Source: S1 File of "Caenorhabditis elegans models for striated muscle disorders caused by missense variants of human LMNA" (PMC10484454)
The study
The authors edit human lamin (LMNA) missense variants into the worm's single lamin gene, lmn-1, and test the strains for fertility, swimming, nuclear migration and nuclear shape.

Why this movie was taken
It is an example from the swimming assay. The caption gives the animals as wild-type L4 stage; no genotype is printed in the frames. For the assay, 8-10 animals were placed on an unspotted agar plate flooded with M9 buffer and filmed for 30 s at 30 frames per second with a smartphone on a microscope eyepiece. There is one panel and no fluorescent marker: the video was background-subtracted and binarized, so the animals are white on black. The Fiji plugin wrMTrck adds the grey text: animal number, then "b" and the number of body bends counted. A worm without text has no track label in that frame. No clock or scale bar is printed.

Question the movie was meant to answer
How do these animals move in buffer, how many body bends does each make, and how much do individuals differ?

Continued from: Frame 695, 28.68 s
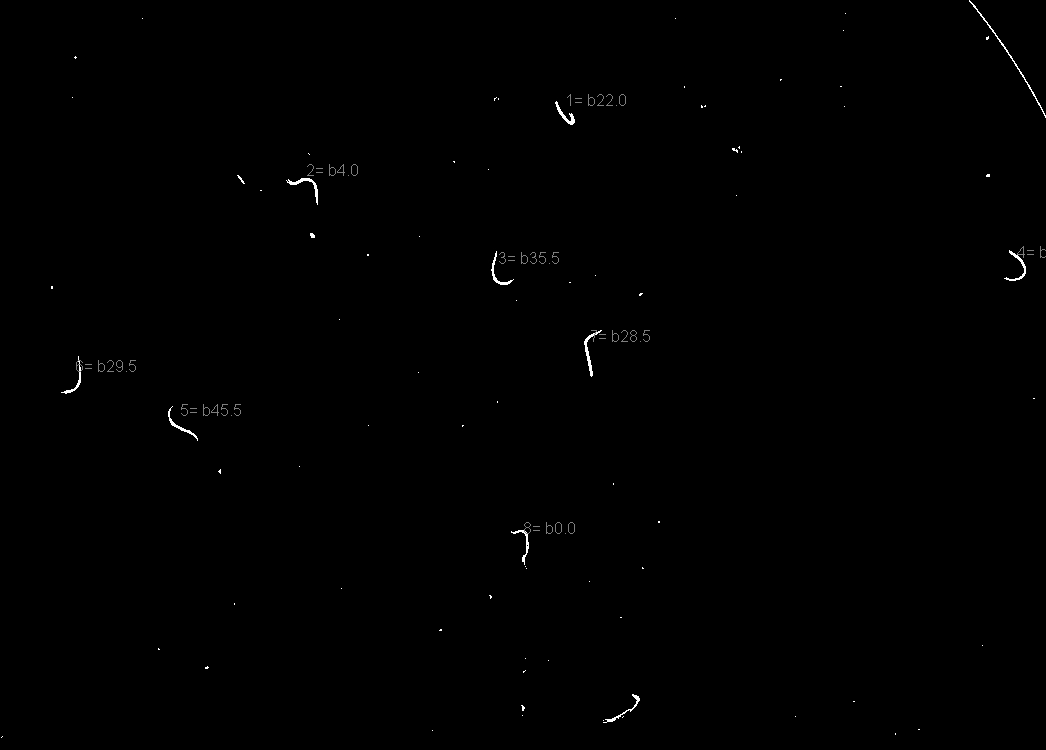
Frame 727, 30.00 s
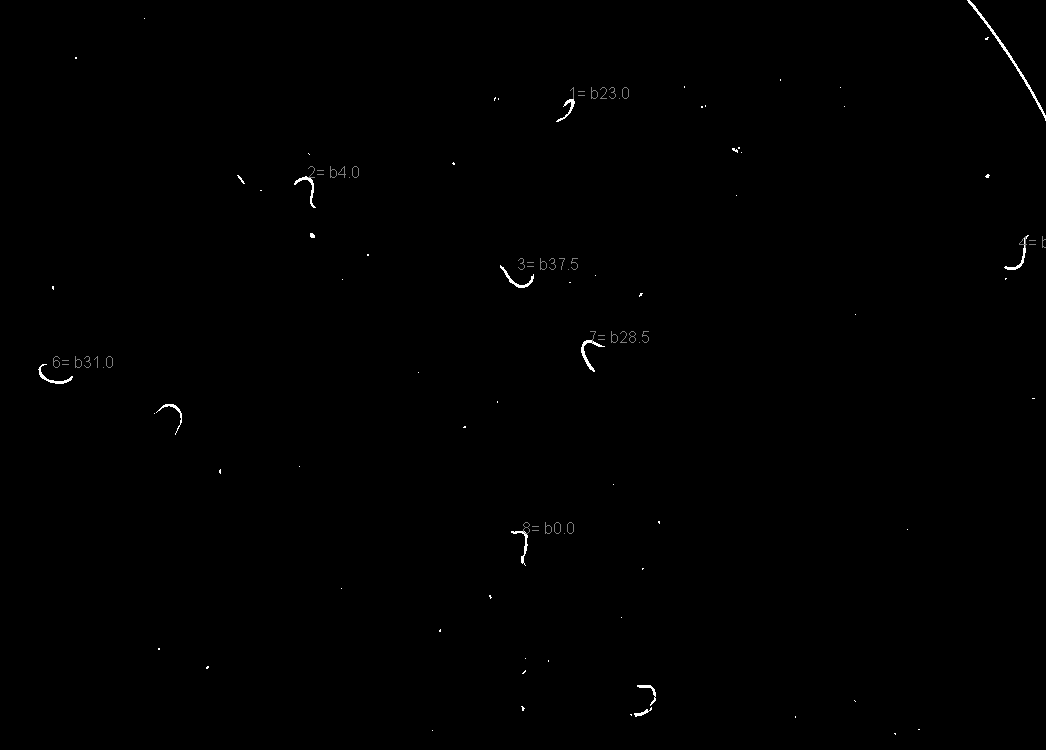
Animal 7's motor circuit makes its longest one-sided hold here: its muscles keep the body in the same hook throughout, about 2 s including the earlier hold, with its count stuck at 28.5. A recent full swimmer thus comes to resemble slow animals 2 and 8, so a stationary, bent posture need not mean damaged muscle. Whether this is a late switch or a true pause is unclear.

Animal 3 completes about two full C-to-opposite-C cycles of roughly 0.7 s, gaining exactly 2.0. Animal 5 still reverses fully but slows from about 0.6 s to 0.7–0.9 s per cycle, losing its label only at the very end. With so few slow strokes, this could be fatigue or ordinary variation. Animal 4 coils for at least a quarter-second, then reopens.

Last readings are 47.0 (5), 37.5 (3), 31.0 (6), 28.5 (7), 23.0 (1), 4.0 (2) and 0 (8), with 4 hidden and the ninth uncounted. The wide wild-type spread therefore persists, still most consistent with motor timing and state.

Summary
C. elegans swims by alternating contraction of dorsal and ventral body-wall muscle against a pressurised cuticle. From other work, motor neurons excite one side while relaxing the other, and proprioception helps pass the bend along. At 0.00 s the nine worms hold unrelated postures, and by 1.57 s seven are swimming. Good swimmers go from one C to the opposite C in about 0.25–0.35 s. Animal 5 did this most consistently, at about 0.6–0.7 s per cycle through 28.68 s with little sign of fatigue, before slowing near the end. The ninth worm, mostly uncounted, was faster while steady, near 2 cycles per second from 18.76 to 21.90 s.

Other swimmers repeatedly held one bend too long, often closing a ring: animal 3 by 1.57 s, 1 from 2.98 s, 7 at 8.18 and 10.74 s, and 4 from 12.07 to 15.29 s. Most then resumed full-sided strokes, so late switching in the motor circuit is more likely than weak muscle. Animal 7 was still holding its hook at 30.00 s. Animal 2 reshaped slowly without rhythm, and animal 8 flexed only locally.

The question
The movie answers partly. How they move is clear: most alternate C-shaped bends, interrupted by coils and holds. Each half-step usually matches one one-sided bend; animal 5's 94 half-steps match about 93 measured bends. Last readings are 47.0 for animal 5 (label lost only at the end), then at 30.00 s 37.5 (3), 31.0 (6), 28.5 (7), 23.0 (1), 4.0 (2) and 0 (8). That is about 1.6 to 0 full cycles per second, a wide spread even among these animals. Animal 4's total is cut off, and the ninth worm was scored for only about 2.5 s, under two labels (25.21 s). False counts on a nearly straight body were few (animal 3 at 23.64 s, 6 at 28.68 s). No genotypes are compared, so lamin effects cannot be judged.

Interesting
1. Coils and long one-sided holds often lower counts, although both sides can contract strongly. Late opposing inhibition would fit: worms lacking GABA transmission swim at lower frequency (PMC7986531). A turning command could itself cause it, since in crawling worms tyramine reduces GABA release onto ventral muscle during tight turns (PMC3614513). Late switching is fairly likely, its source uncertain. Calcium imaging of motor neurons and muscle during swimming, plus GABA and tyramine mutants, would test this.

2. Animals 2 and 8 reshape over seconds without swimming. Molting lethargus would suit L4 animals, and a persistent, actively held bend is typical of it (PMC4099128), but injury, snagging or low arousal fit too; confidence is low. Checking pumping and molt stage, prodding the worms and refilming them later would separate these.

3. Bend rate and travel can separate. By 8.18 s animals 4 and 5 had nearly equal counts (13.0 and 12.5), yet 5 lay about two body lengths from its start and 4 only half a length. Animal 7 ended within a third of a length of its start despite 28.5 counts. Differences in wave propagation, reversals or turning might explain this. The separation is clear, the cause unknown. Tracking midline curvature and head direction at higher magnification would test it, and could reveal muscle defects that a bend count misses.

